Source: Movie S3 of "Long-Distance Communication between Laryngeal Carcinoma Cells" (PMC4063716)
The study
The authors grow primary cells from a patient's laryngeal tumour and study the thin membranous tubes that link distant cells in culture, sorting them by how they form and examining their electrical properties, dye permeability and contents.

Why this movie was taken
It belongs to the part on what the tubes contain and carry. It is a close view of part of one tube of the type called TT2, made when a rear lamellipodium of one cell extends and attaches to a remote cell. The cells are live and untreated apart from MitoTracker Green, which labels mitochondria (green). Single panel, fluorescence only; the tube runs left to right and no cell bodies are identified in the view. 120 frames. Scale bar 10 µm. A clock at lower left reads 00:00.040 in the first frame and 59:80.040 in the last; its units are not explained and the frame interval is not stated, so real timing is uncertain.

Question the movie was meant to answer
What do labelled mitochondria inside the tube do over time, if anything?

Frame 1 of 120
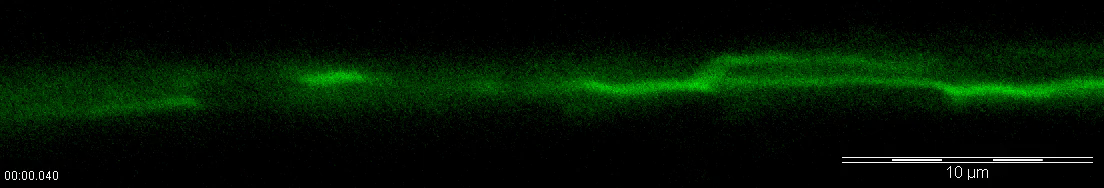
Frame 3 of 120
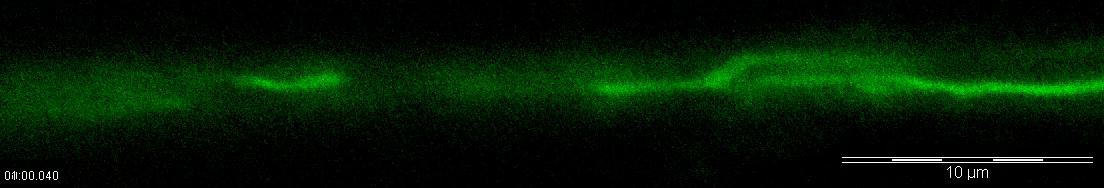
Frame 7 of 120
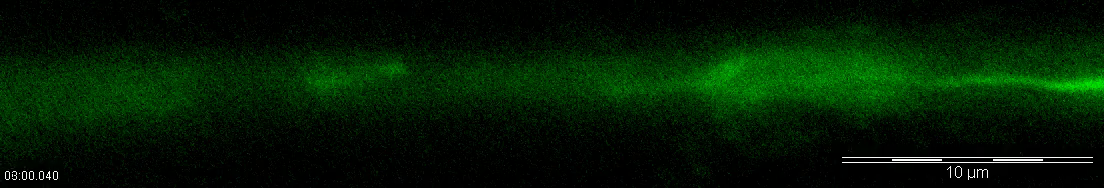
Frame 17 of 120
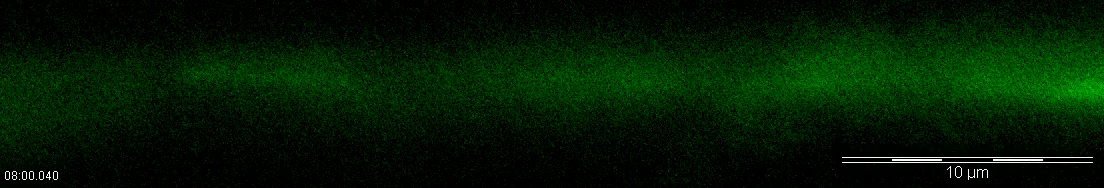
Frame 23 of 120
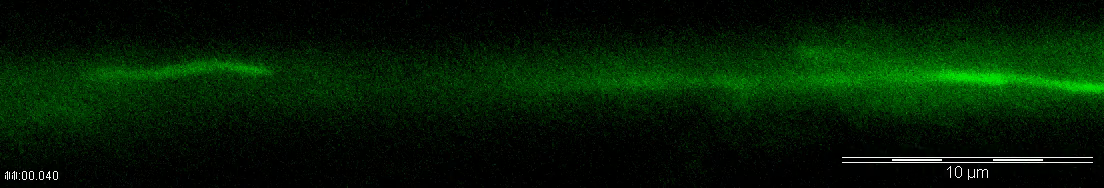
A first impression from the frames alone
A fixed landmark in the TT2 where mitochondrial threads fork, end or stay anchored for the whole hour. Seen: the thread forks here in frames 1-7. From frames 26 to 41 the leading portion of the long threads ends within about 1.5 µm of this place, while the mitochondria on the other side back away. From frames 78 to 120 a crossing, the arch and then the near end of the paired threads keep returning to it, and a gap persists beside it from frame 108. Different mitochondria therefore respect the same spot, although others travel through it. The haze just beyond it is wider and brighter in frames 4-21, and a very faint smear sometimes lies below it. Inference: the tube may have a local structure here, such as a swelling, a side branch, a junction between two cell processes, a track end or an anchoring site. The notes treat the fork, gap and arch as separate events. If the tube has an internal junction, this is a candidate place for it.

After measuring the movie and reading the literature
Mitochondria fork where a cell tube broadens
In one tube between cancer cells, the outline steps wider at one fixed place for most of an hour and mitochondrial threads fork and separate just beyond it, but they also pass through and stop at other places too, so it is not shown to halt them.

The first reader described one place, about 28 µm along a TT2, where mitochondrial threads fork, end or stay anchored for the hour. The place is real as a structure. That it stops mitochondria is not shown.

The test the stopping claim most needs came out against it. When every tracked thread end is shifted at random along the tube, 11 of 59 tracks near the site are more than expected (6.0, p=0.03), but the site was picked after looking, and the best site anywhere is within chance (p=0.16). Ends dwell as long at several other places, and a single thread spans the site in 46 of 120 frames. A sealed partition is therefore unlikely, though one projection cannot exclude a thread lying over another process.

The named events are nevertheless there, within about 2 µm: a fork at the start, a resting end facing a retreating one in frames 26-42, an arch anchored in frames 77-101 and a late gap.

The structural evidence does not rely on thread ends. The lower outline steps outward here in 9 of 10 time blocks. I tested whether splayed threads make the step: in 58 in-focus frames without splay it is still 10 pixels, about 0.4 µm, against at most 4 elsewhere in the tube. It is one-sided; the upper edge shows nothing special. A dim stub and fringe lie off the axis below it; the stub exceeds its control in 12 of 12 blocks. Separated threads rise from 5-8% of frames before the site to about 45% some 4-6 µm beyond it, then fall again.

My reading is a local shoulder with a side fringe, where a narrower stretch meets a broader one and threads have room to lie apart. It does not force them apart: the step is present without splay. A side branch or a crossing process would look much the same. Movie S1 shows that these cells can form a shoulder with a one-sided fan on a retracting process, one example, judged by eye and larger.

Seen: the step, the stub, the thread events. Untested: the membrane, the cytoskeleton and any causal link; no such channel and no second mitochondrial movie exist. The count is one tube.

The source paper says that mitochondria are present and can move in the tubes. Its live mitochondrial figure, tube-shape figures and tissue figure do not connect tube shape with mitochondria. Other nanotube papers were read only in passages, and none reported this. Pausing of mitochondria in axons is well known (abstracts). It is a modest new case. Membrane, tubulin and MitoTracker imaging at several shoulders would decide.

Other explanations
1. Coincidence: the ends merely happen to fall near the shoulder. FOR: tube-wide p=0.16 and 0.38, other dwell sites. AGAINST: the step and fringe are independent of thread ends, but that shows a structure, not a link. About 0.5 for the 'ends' part; compatible with the shoulder.
2. Outline step made by splayed or defocused mitochondria. FOR: outline is haze; f8-21 are defocused. AGAINST: step present without splay and in focus. About 0.07.
3. Side branch or another process crossing beneath. FOR: stub leads away from the tube, one-sided step. AGAINST: no mitochondrion was seen entering it; no second tube is visible. About 0.2; not separable from a shoulder with fringe in these data.
4. Internal junction or partition. FOR: opposed ends with a gap in f26-41; the paper shows Cx43 at paws and at TT4 crossings. AGAINST: threads span the site in 46 of 120 frames (a thread over another process could mimic this in projection). About 0.08.
5. Microtubule track end or anchoring protein: no evidence either way. About 0.1.

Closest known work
Nearest opened: PMC4063716, the source: mitochondria move in the TT2 of this movie, and wide-to-thin shapes are shown separately. Left as new: one fixed shoulder in one TT2 coinciding with forks and thread separation. Others opened by keyword passages: PMC9806176 (mitochondria with microtubules in urothelial nanotubes, Cx43 at tube ends; no mid-tube site in the passages); PMC2812493 (epithelial bridges 1-20 µm wide, extensions of variable diameter; no mitochondrial stops in the passages); PMC4710989 (same laboratory, HeLa and LSCC tubes; none in the passages); PMC5833423 (only the abstract matched: mitochondria in nanotubes at about 17.5 nm/s, microtubule-dependent). Search abstracts only, not opened: PMC6579510 and PMC4705540 (stationary and moving axonal mitochondria, pauses). Established knowledge, not tested here: mitochondria align in narrow processes, spread in wider ones and can pause at branch points.

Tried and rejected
First ridge detector thresholded too low, noise tips everywhere, discarded. Second setting found no branch points and its plot failed. The third follows threads that can be seen (e.g. the isolated left mitochondrion, f19-73) but detects few forks (0.15 per frame), so forks were judged by eye and branch counts were not used. Barrier test by thread continuity: 0.44 at x 690 and 0.33 at x 720-750, against 0.63 at x 660 and 0.56-0.74 at x 810-840, but 0.12-0.34 at many other positions, so not unique. Upper-outline step: nothing special at the site in unsplayed frames. Stub brightness does not follow splay (residual -0.11 splayed, +0.08 unsplayed, sd 0.80). S2 kymograph: a bead fixed beside the tube is passed by a cargo, not the same phenomenon.

